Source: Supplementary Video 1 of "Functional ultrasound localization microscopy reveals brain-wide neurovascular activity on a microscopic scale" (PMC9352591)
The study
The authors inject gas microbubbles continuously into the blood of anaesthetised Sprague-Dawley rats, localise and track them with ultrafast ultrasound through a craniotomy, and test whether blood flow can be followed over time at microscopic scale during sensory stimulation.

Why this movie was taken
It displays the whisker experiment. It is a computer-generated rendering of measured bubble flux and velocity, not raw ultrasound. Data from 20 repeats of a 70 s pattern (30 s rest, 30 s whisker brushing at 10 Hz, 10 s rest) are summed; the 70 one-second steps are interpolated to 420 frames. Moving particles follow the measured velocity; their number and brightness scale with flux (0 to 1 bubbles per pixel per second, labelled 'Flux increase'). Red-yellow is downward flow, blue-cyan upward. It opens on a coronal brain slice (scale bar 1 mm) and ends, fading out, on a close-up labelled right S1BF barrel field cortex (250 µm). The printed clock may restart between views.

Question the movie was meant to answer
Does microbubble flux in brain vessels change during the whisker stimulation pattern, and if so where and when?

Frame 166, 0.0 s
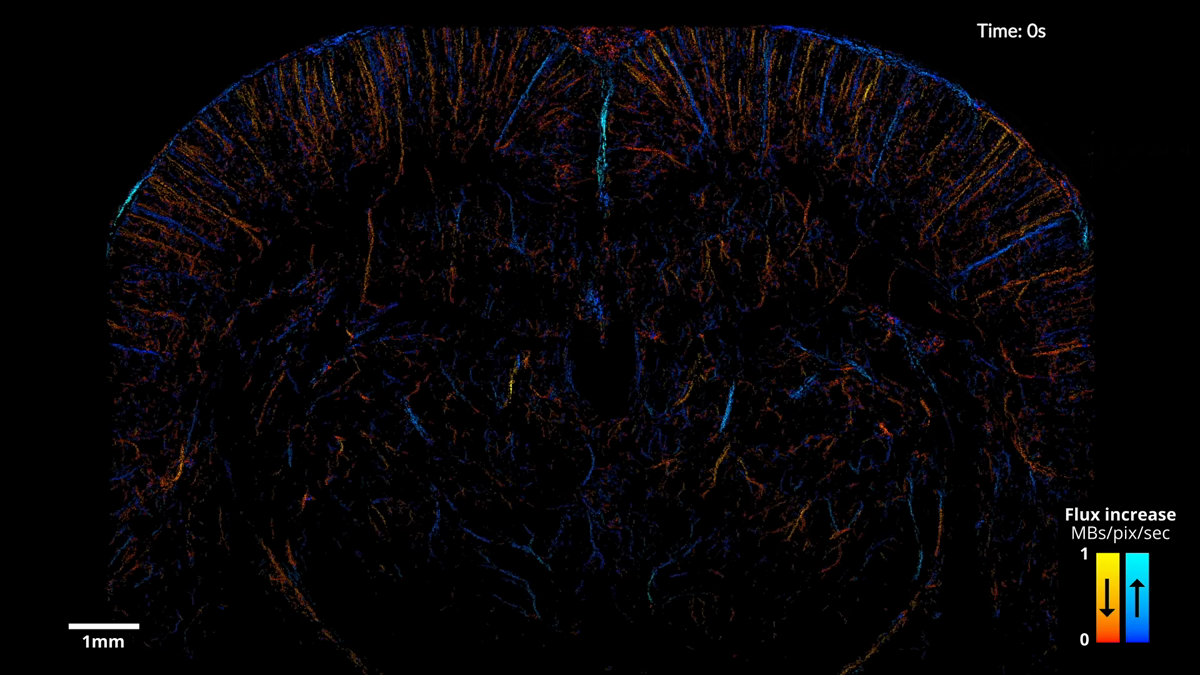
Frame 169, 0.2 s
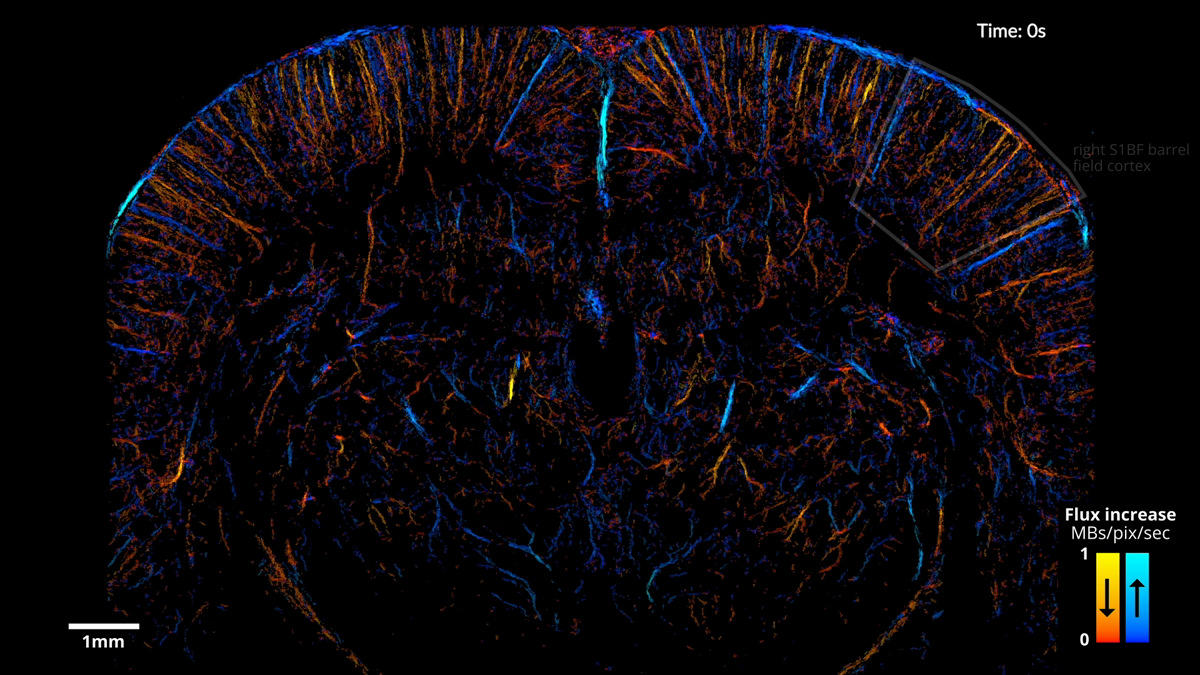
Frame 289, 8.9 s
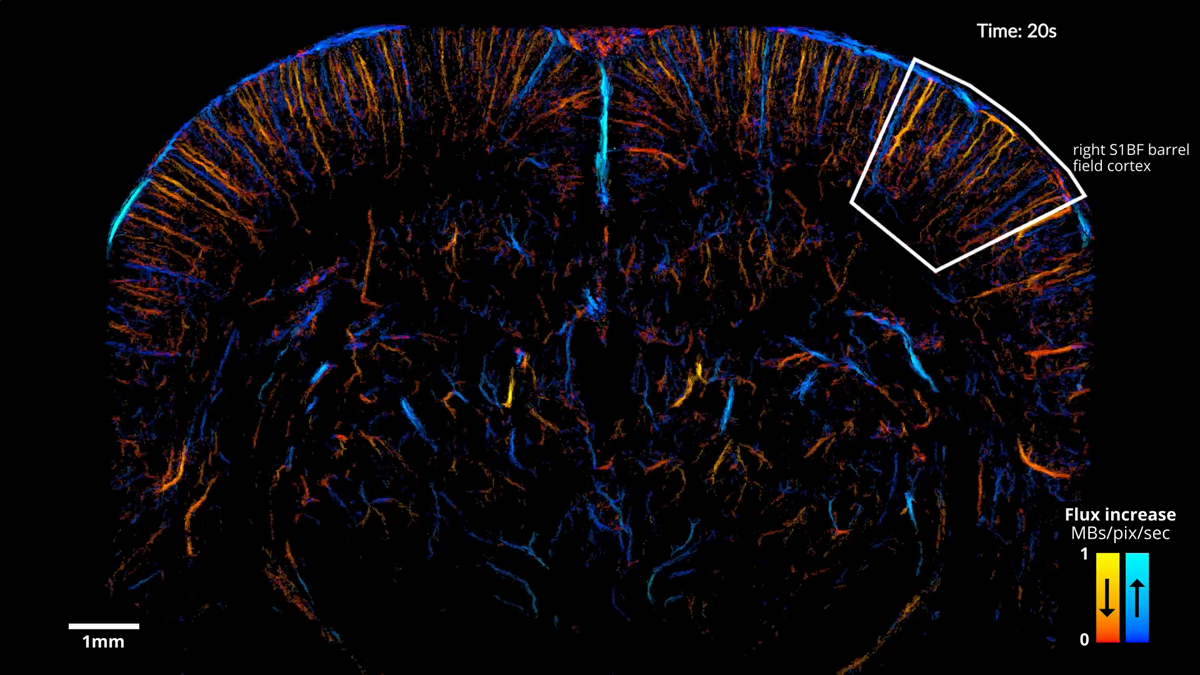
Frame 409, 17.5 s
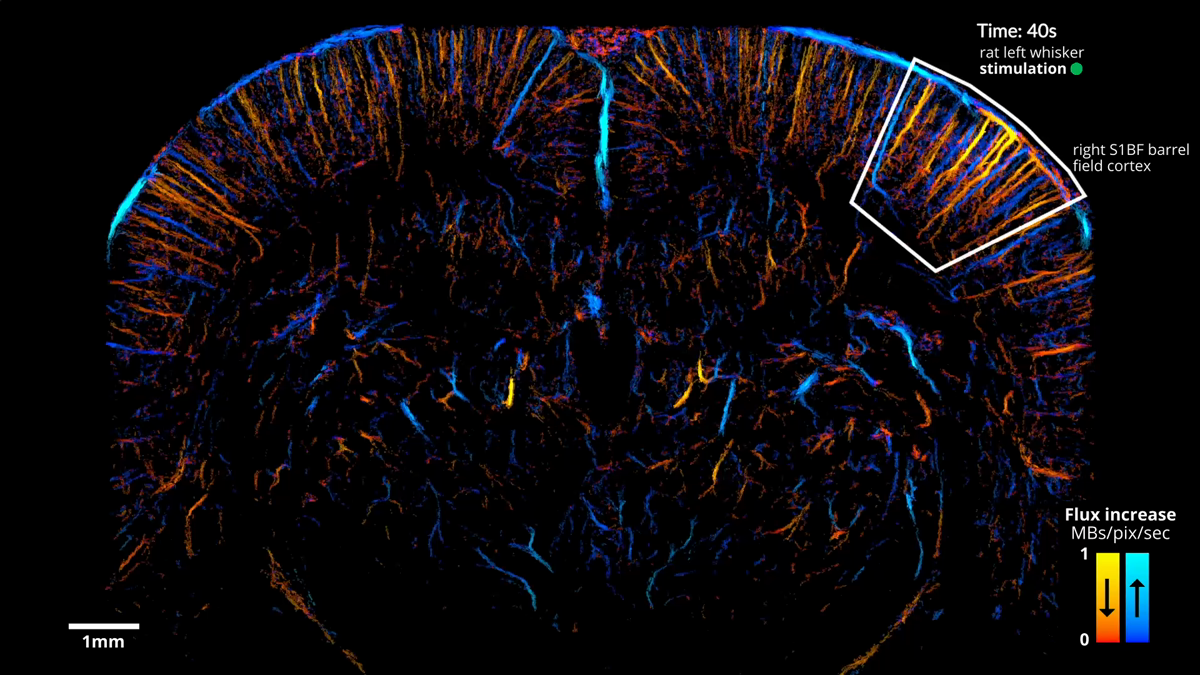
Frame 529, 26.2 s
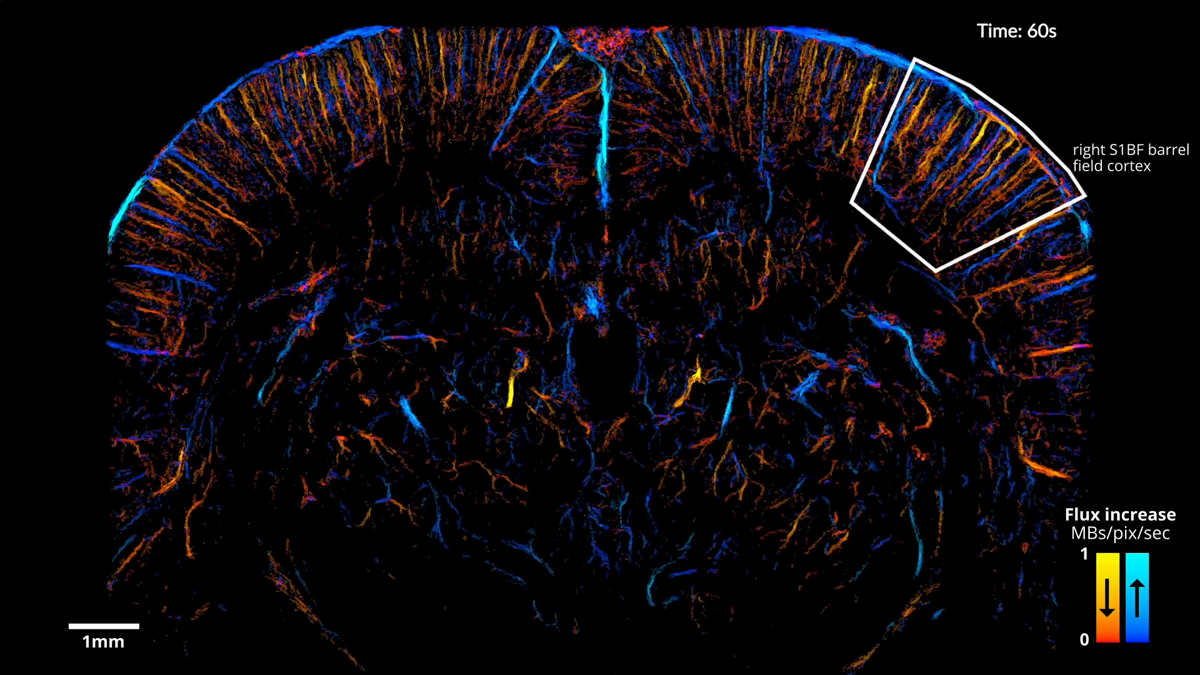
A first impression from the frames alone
The responding feeder group surges and sags at rest in the 20-repeat sum, possibly as ringing locked to the previous stimulus. Seen: near clock 8 to 11 s the feeder and two penetrating arterioles carry high flux, fall by 14 to 18 s, and the feeder refills by 20 to 24 s. The right field stands out more than the left near 9 s. These vessels later carry much of the whisker response. Inference: the pattern lasts 70 s; if repeats follow without gap or jitter, clock 10 s is about 20 s after the previous brushing ended. Fall near 65 s, peak near 10 s, trough near 17 s could be a damped, stimulus-reset arteriolar oscillation rather than noise. Unlocked vasomotion (known near 0.1 Hz) should dilute over 20 repeats. Caution: five-second pooling of sparse counts can create similar swings, and the replay is not independent.

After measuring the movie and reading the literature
Resting vessel flicker, probably counting noise exaggerated by rendering
One small arteriole group in the whisker cortex brightens and dims together before stimulation, but the other vessels that respond to the whiskers do not follow it, so chance bubble counts boosted by the animation are a likelier cause than a rhythm left over from the last stimulus.

What could not be tested comes first: per-repeat traces, true bubble counts and jittered rest intervals are not in the files, so the cause of this flicker is inferred.

The first reader saw the arteriole group that later carries much of the whisker response brighten at rest near clock 8-11 s, fade by 14-18 s and refill, and suggested ringing after the previous stimulus. The surge and sag are in the pixels: the feeder goes from 1.4 to 0.39 times its resting mean, and two penetrating arterioles peak near 1.6. All 4 of 4 segments along this arbor share it, and they are more coherent than time-shifted traces would be (p=0.0006). That counts against dismissing it, though the arbor was picked after the fact and its segments share bubbles. The refill at 20-24 s is feeder only; the branches wait until about 24-25 s.

If the stimulus reset the vessels, the other responders should follow. Of 23 strong responders outside the arbor, 7 show the bump and 7 its reverse, with mean 0.02 and standard error 0.11. Responders as a set are no more coherent at rest than chance (p=0.45). Weak responders flicker as much as strong ones (median swing 1.45 and 1.33), and 9% of local four-segment groups swing as much as this arbor. The same segments show the evoked response clearly, so the measurement is not blind. In the paper, the evoked time course flattens at rest as repeats are added, the opposite of a locked bump emerging, and the penetrating-vessel mean peaks near 15 s, when the feeder is dimmest.

The swings look large partly because of the rendering. Particles are replicated in proportion to flux, and colour intensity is scaled by flux again. For the one branch that I could match to a published measurement, the paper gives 40-50% more bubbles during stimulation and the movie 245%. If that gain holds at rest, the true swing is about 20%. Poisson counts in the same 5-s window give 22-50% for 200 down to 40 bubbles, with peaks about 10 s apart. Passage rates in PMC6385220 suggest a few tens. These figures fit only loosely; with no display gain, the swing would exceed such noise.

I put counting noise plus rendering at about 70%, spontaneous unlocked flow variation at 20%, and stimulus-locked ringing at about 6%. Surge and sag are confirmed for one arbor in one rat; the joint refill and the ringing are not.

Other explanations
A. Stimulus-locked damped ringing, about 6%. For: 20 x 70 s patterns ran without gaps; the post-stimulus dip near 65 s is real and plotted; all 4 arbor segments share the bump; responder mean is 1.09 at 9 s, 0.91 at 13 s, 1.07 at 23 s. Against: this mean comes from the arbor (other 23 responders 0.02 +/- 0.11); no joint refill; in Ext. Data Fig. 9G the rest part of the evoked time course has a dip near 8-10 s at 1-5 repeats and is nearly flat at 10-20 repeats, i.e. no locked bump accumulates in the evoked mode; the published penetrating-vessel mean peaks near 15 s, when the feeder is at its minimum.
B. Spontaneous unlocked local flow variation or vasomotion surviving the 20-repeat sum, about 20% as main cause. For: arbor coherence, weak short-range correlation, single-pattern variation in Ext. Data Fig. 2E. Against: cannot be separated from shared-bubble counting noise; should shrink with averaging.
C. Bubble supply, about 3%. Against: vessels peak at different times; detection is steady after about 200 s.
D. Splice or duplicate frames, under 1%: successive differences 0.68-6.12, none zero.
E. Early feeder filling as anticipation: the centred 5-s window brings the response forward by only 2.5 s; the feeder rise from 18 s is not shared by its branches.

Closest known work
Nearest opened: PMC6385220 (passages): bubble passage rates by vessel diameter in rat brain, the same sampling limit; static mapping, no repeated stimulus. PMC9352591 (source, opened): says small-vessel signals are sparse and plots comparable humps for single pixels; does not name this feeder. PMC3488699 (passages opened): whisker stimuli in anaesthetised rodents, ongoing fluctuations superpose on responses with varying phase; optical. PMC11023696 (abstract only): visual entrainment of mouse vasomotion at 0.25 Hz. PMC13138759 (abstract only): model with rapid constriction just after activation. Left as new: only that one arbor flickers coherently in this render, with cause unknown; no new biology is claimed.

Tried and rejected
Wide-view segmentation merged most right barrel vessels, leaving 3 responders; redone on close-up skeleton segments. Responder-specific bump: none outside the arbor. Responder coherence at rest: none (p=0.45; p=0.89 without arbor). Feeder-branch lag: art2 best at 0 to +1 s, art1 inconsistent. Left-right difference: slight. Non-responders' coherence: p=0.10. Positive control: the same segments show the evoked response clearly (26 of 67 at least 1.8-fold). I withdraw my earlier argument that feeder and art1 must move together, since art1 appears to leave upstream of the mask. Bubble counting in Video 3 was not attempted: about 5 s only.

